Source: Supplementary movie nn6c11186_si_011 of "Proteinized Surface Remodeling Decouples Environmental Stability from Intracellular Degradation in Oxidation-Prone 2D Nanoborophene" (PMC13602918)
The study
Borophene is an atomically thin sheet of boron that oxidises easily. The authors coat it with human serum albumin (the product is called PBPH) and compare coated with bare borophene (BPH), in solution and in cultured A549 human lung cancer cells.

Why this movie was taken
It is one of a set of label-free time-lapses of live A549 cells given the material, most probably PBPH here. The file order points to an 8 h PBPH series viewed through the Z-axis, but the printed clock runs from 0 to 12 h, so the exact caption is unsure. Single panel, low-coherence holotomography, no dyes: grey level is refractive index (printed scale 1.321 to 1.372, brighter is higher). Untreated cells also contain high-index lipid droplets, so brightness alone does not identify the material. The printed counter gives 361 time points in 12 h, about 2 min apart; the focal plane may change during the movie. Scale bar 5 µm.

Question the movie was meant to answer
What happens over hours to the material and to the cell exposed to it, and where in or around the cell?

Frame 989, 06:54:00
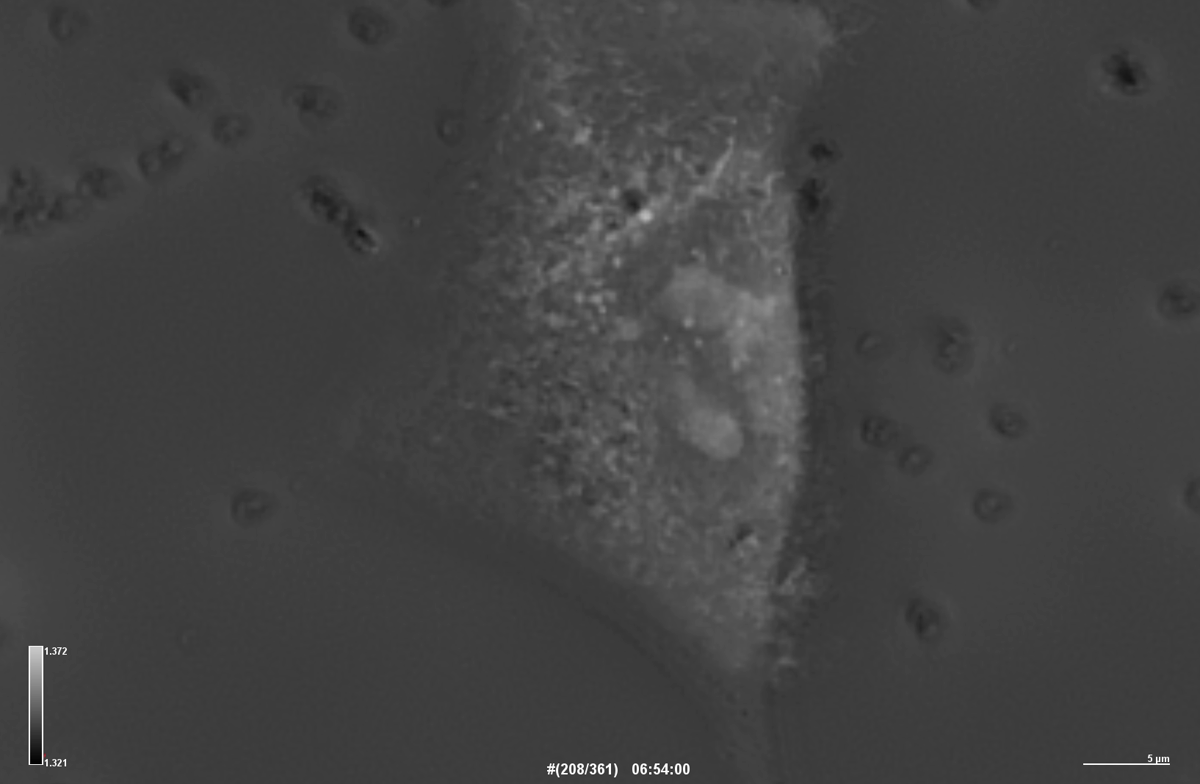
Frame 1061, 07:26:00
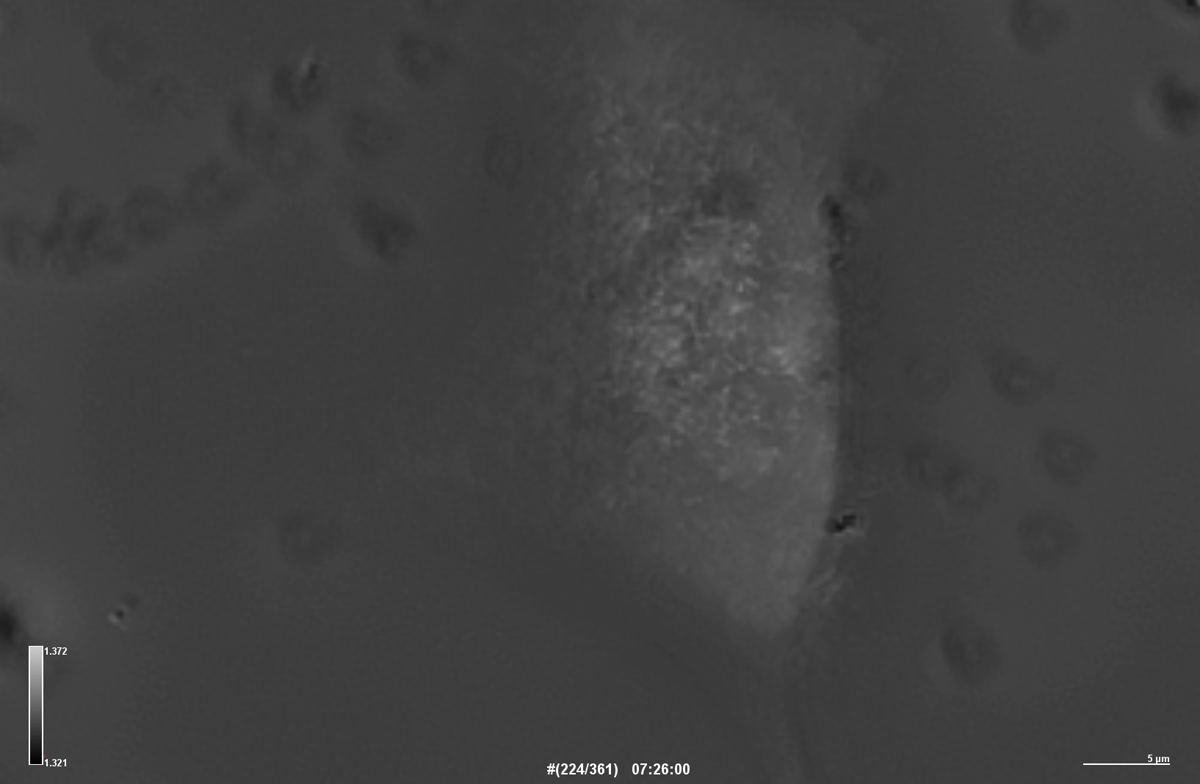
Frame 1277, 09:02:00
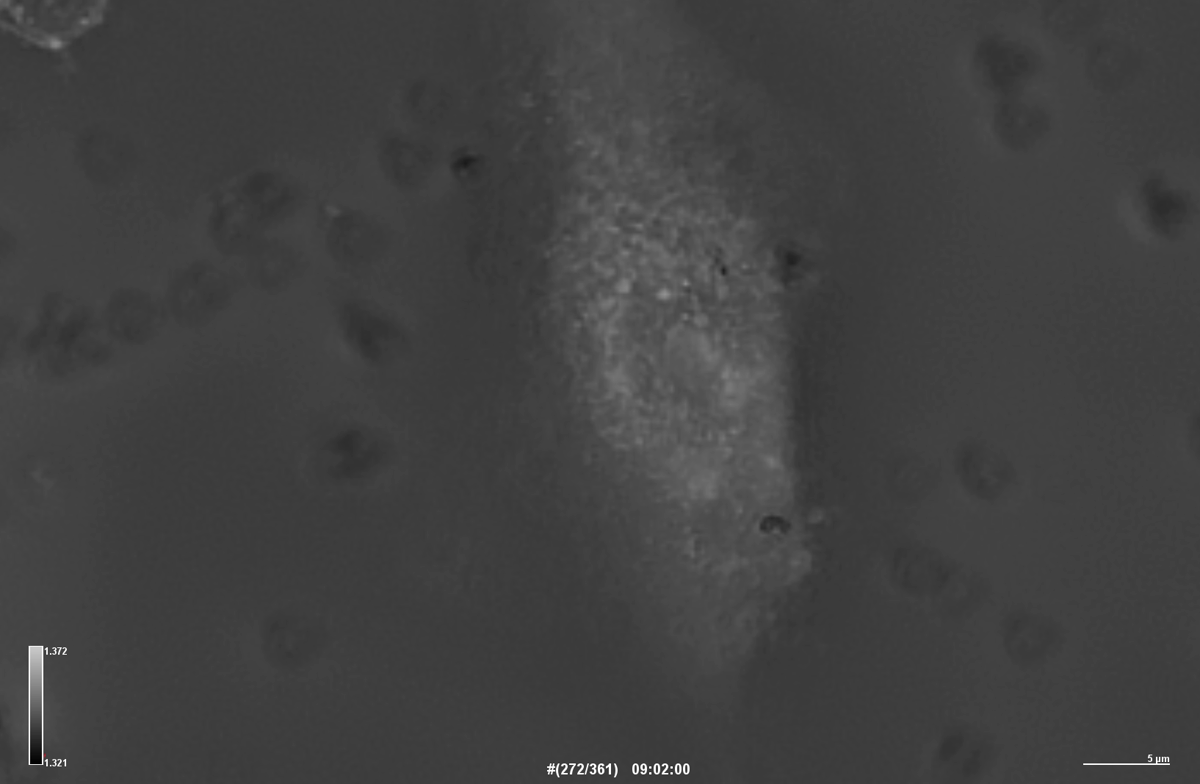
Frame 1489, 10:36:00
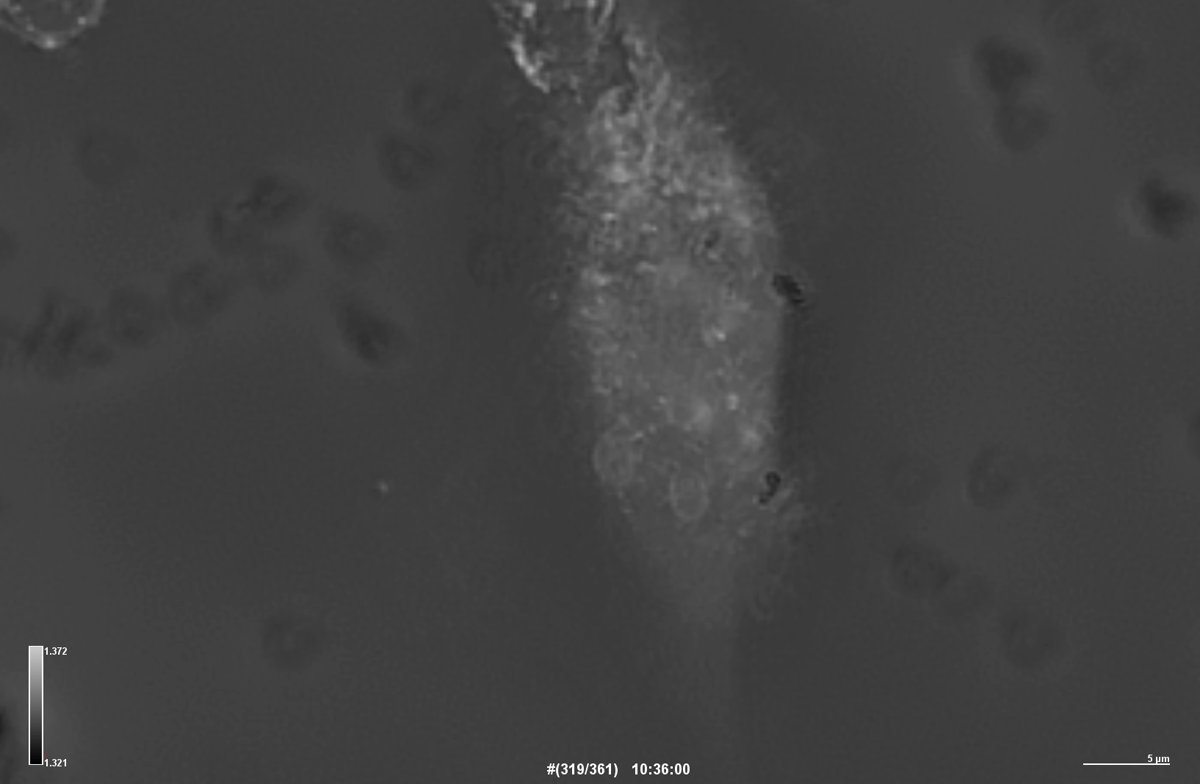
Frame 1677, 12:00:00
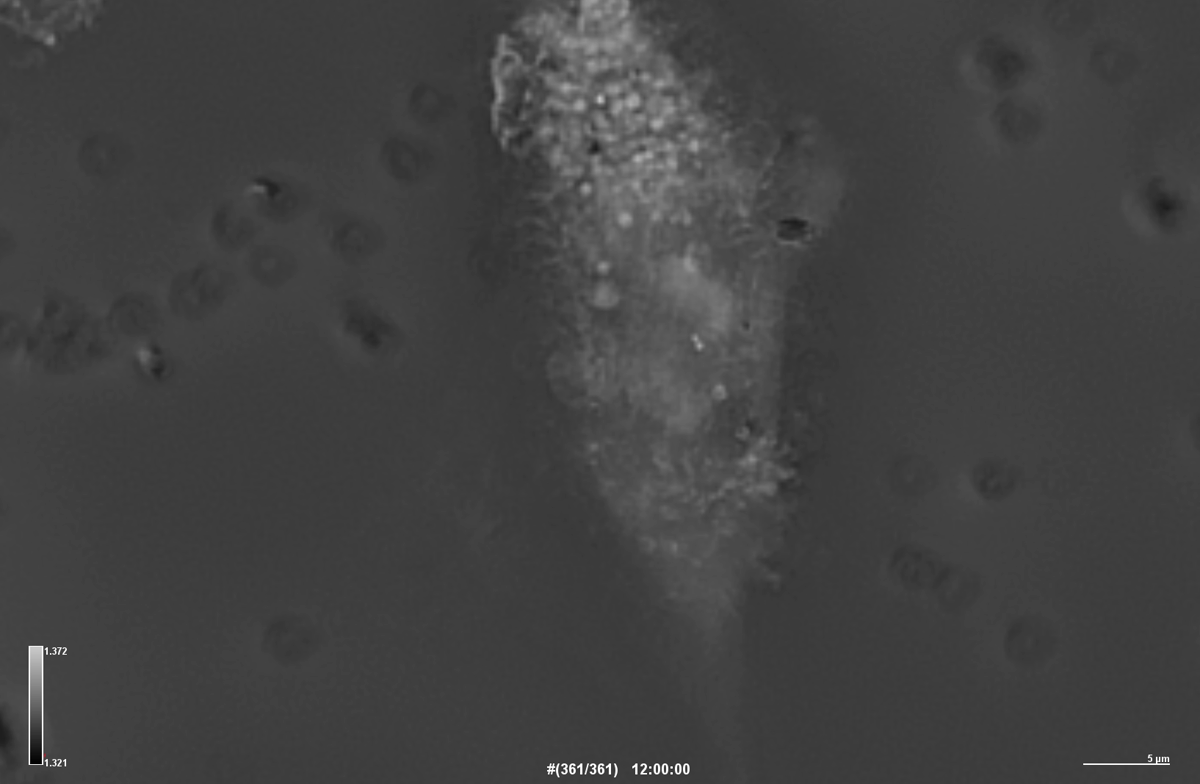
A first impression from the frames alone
Two thin-walled rings fall behind on the upper surface while the nucleus and a flank particle move forward. Seen: a ring 2-3 µm wide is suggested at 08:28, clear at 08:48, and joined by a second by about 08:54-09:10. Both are recognisable until 10:36. From 08:48 to 10:36 the first ring ends roughly 3 µm nearer the tail relative to particles on the dish. The second stays nearly in place from 09:10. The nucleus meanwhile advances about 4.5 µm, and the compact particle also moves forward before slipping back. Established: typical blebs retract within minutes, and dorsal cortex often flows rearward in crawling cells. Inference: the rings may be stable membrane domes, attached large vesicles or persistent ruffle loops carried by dorsal cortical flow, while the flank margin rides with the cell body. The notes record the rings but not this opposed motion. It suggests that fate on the surface depends on location.

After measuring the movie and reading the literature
Two bubble-like rings linger on a crawling cell
In one crawling lung cancer cell, two thin-walled rings about 2 µm wide on the upper side slipped back by 2-3 µm in about 25 minutes and then lagged for over an hour while the nucleus moved forward; what they are, and what moved them, was not tested.

Two tests needed for the mechanism could not be run: a z-stack with a membrane marker, to say what the rings are, and a cortex marker, to say what moves them. Everything below concerns one cell, two rings and one flank particle.

The rings are real. They lie over the tail-side half from about 08:28-08:48 to at least 10:45, and measure about 2.2 and 1.5-2.1 µm. They are sharpest just after the reported window, in high focal planes where most of the cell is blurred. In those three frames the centre of the first ring is close to medium. That was not seen in its other frames, nor ever in the second ring. A surface dome or tethered vesicle is the better reading, but a vacuole under the membrane remains possible.

The opposed motion is present but differs from the claim. Both rings shift 2-3 µm tailward, largely between 08:48 and 09:15, then stop. By hand-seeded positions the step is about 3 µm; the automatic track of the first ring gives nearer 2 µm. Part of the step coincides with refocusing. In the following ninety minutes ring one stays within about 1 µm along the cell axis, ring two wanders somewhat more and drifts 2.5 µm sideways, and the nucleolus advances 3.2 µm of its total 5.2 µm. The flank particle moves forward and slips back as reported.

Later frames speak against the proposed scheme. A ring where the first would be expected appears farther forward at 11:36-12:00, beyond the cell edge at times. Its identity is inferred across a gap, and those points lack drift correction. The flank particle also runs 7 µm forward after 10:46 while the nucleolus stands still, so the flank is not simply riding with the body. Steady rearward flow fits the step only; loose coupling to the nucleus fits the lag, but is an inference.

Repetition is weak. Two of five other movies show ring-like bodies; the one measured is smaller and filled. The opposed motion was testable in none. The borophene-alone movie has faint candidates, there is no untreated movie, and the automatic detector was too insensitive for absence to count. No effect of borophene can be claimed.

The source text, captions and supplement text do not mention the rings; Figures 8 and 9 were not supplied. The nearest opened paper reports beads keeping their place while surface flow passes; another describes large vesicles left behind by retracting cells. This is a modest single-cell case of a known kind.

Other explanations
1. Vacuoles or large endosomes under the upper membrane (about 0.25). For: nested inner ring in R2, R2 interior like its surroundings, macropinocytosis reported for PBPH. Against: sharp in planes above most of the cell; probable R1 outside the outline late.
2. Steady dorsal cortical flow (about 0.15 for the whole track, higher for the step). For: both rings step together. Against: standstill of about 90 min, then probable advance.
3. Refocusing on a sloping or tilted body produces part of the step (about 0.25 for a substantial share). For: R1 jumps 1.1-1.2 µm between 1246 and 1252 as the focus index changes 3.5 to 3.8, and hand and automatic tracks disagree. Against: frames 1234-1246 and 1291-1306 have equal index 3.5 yet differ by 2-3 µm; however that index is a coarse dish-blur measure.
4. Successive unrelated structures (about 0.1 for 1234-1516; open for the later link, about 0.3).
5. Circular ruffles or macropinocytic cups (about 0.05): these normally last minutes (established knowledge).
6. Defocused particles or droplets (about 0.05): dish particles do blur into similar-size discs, but these walls are thin and change outline (R1 oval at 1405, nested R2).

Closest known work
NEAREST OPENED: PMC12849310 (passages). In detached Dictyostelium, rearward surface waves and actomyosin flow leave attached beads without net displacement; it cites earlier work that beads on adherent migrating cells stay stationary relative to the substratum. Same: surface objects holding position over the dish while the cell moves. Different: amoeba and added beads, not cell-made rings on A549.
Also opened: PMC11906356 (passages), blebbisomes left behind in a retraction event; it lists migrasomes (0.5-3 µm) and large oncosomes (1-10 µm) and notes that a bleb typically retracts. Different: those are released, and these rings stay with the cell.
Abstracts only: PMC4328143 (stable-bleb migration), PMC13613449 (A549 plasma-membrane blebs).
LEFT AS NEW: a label-free sighting, in one A549 cell, of two such rings lasting about 2 h with a step, a standstill and possibly a return. Searches in checks gave no such case among titles and abstracts.

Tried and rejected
Automatic ring tracking: lost R2; disagreed with hand seeds for early R1. Whole-frame ring detector: first run gave no output; second found R1 at 1507 but missed both rings at 1300, 1498 and 1501, so its negatives are discarded. Focus index drifts over the movie, so it was compared only over short spans. Track E probably switched particles; not used. Frames 622-1138 inspected: no clear 2 µm ring, but focus varied. si_012 body: fitted diameter about 20 px, about 1.2 µm, brighter inside (81-87) than outside (57-72), so filled and not the same as R1. si_008 ring at frames 400-430 and 550: early dish registration failed, identity across the gap not shown, so motion not scored. Grey was not converted to refractive index.

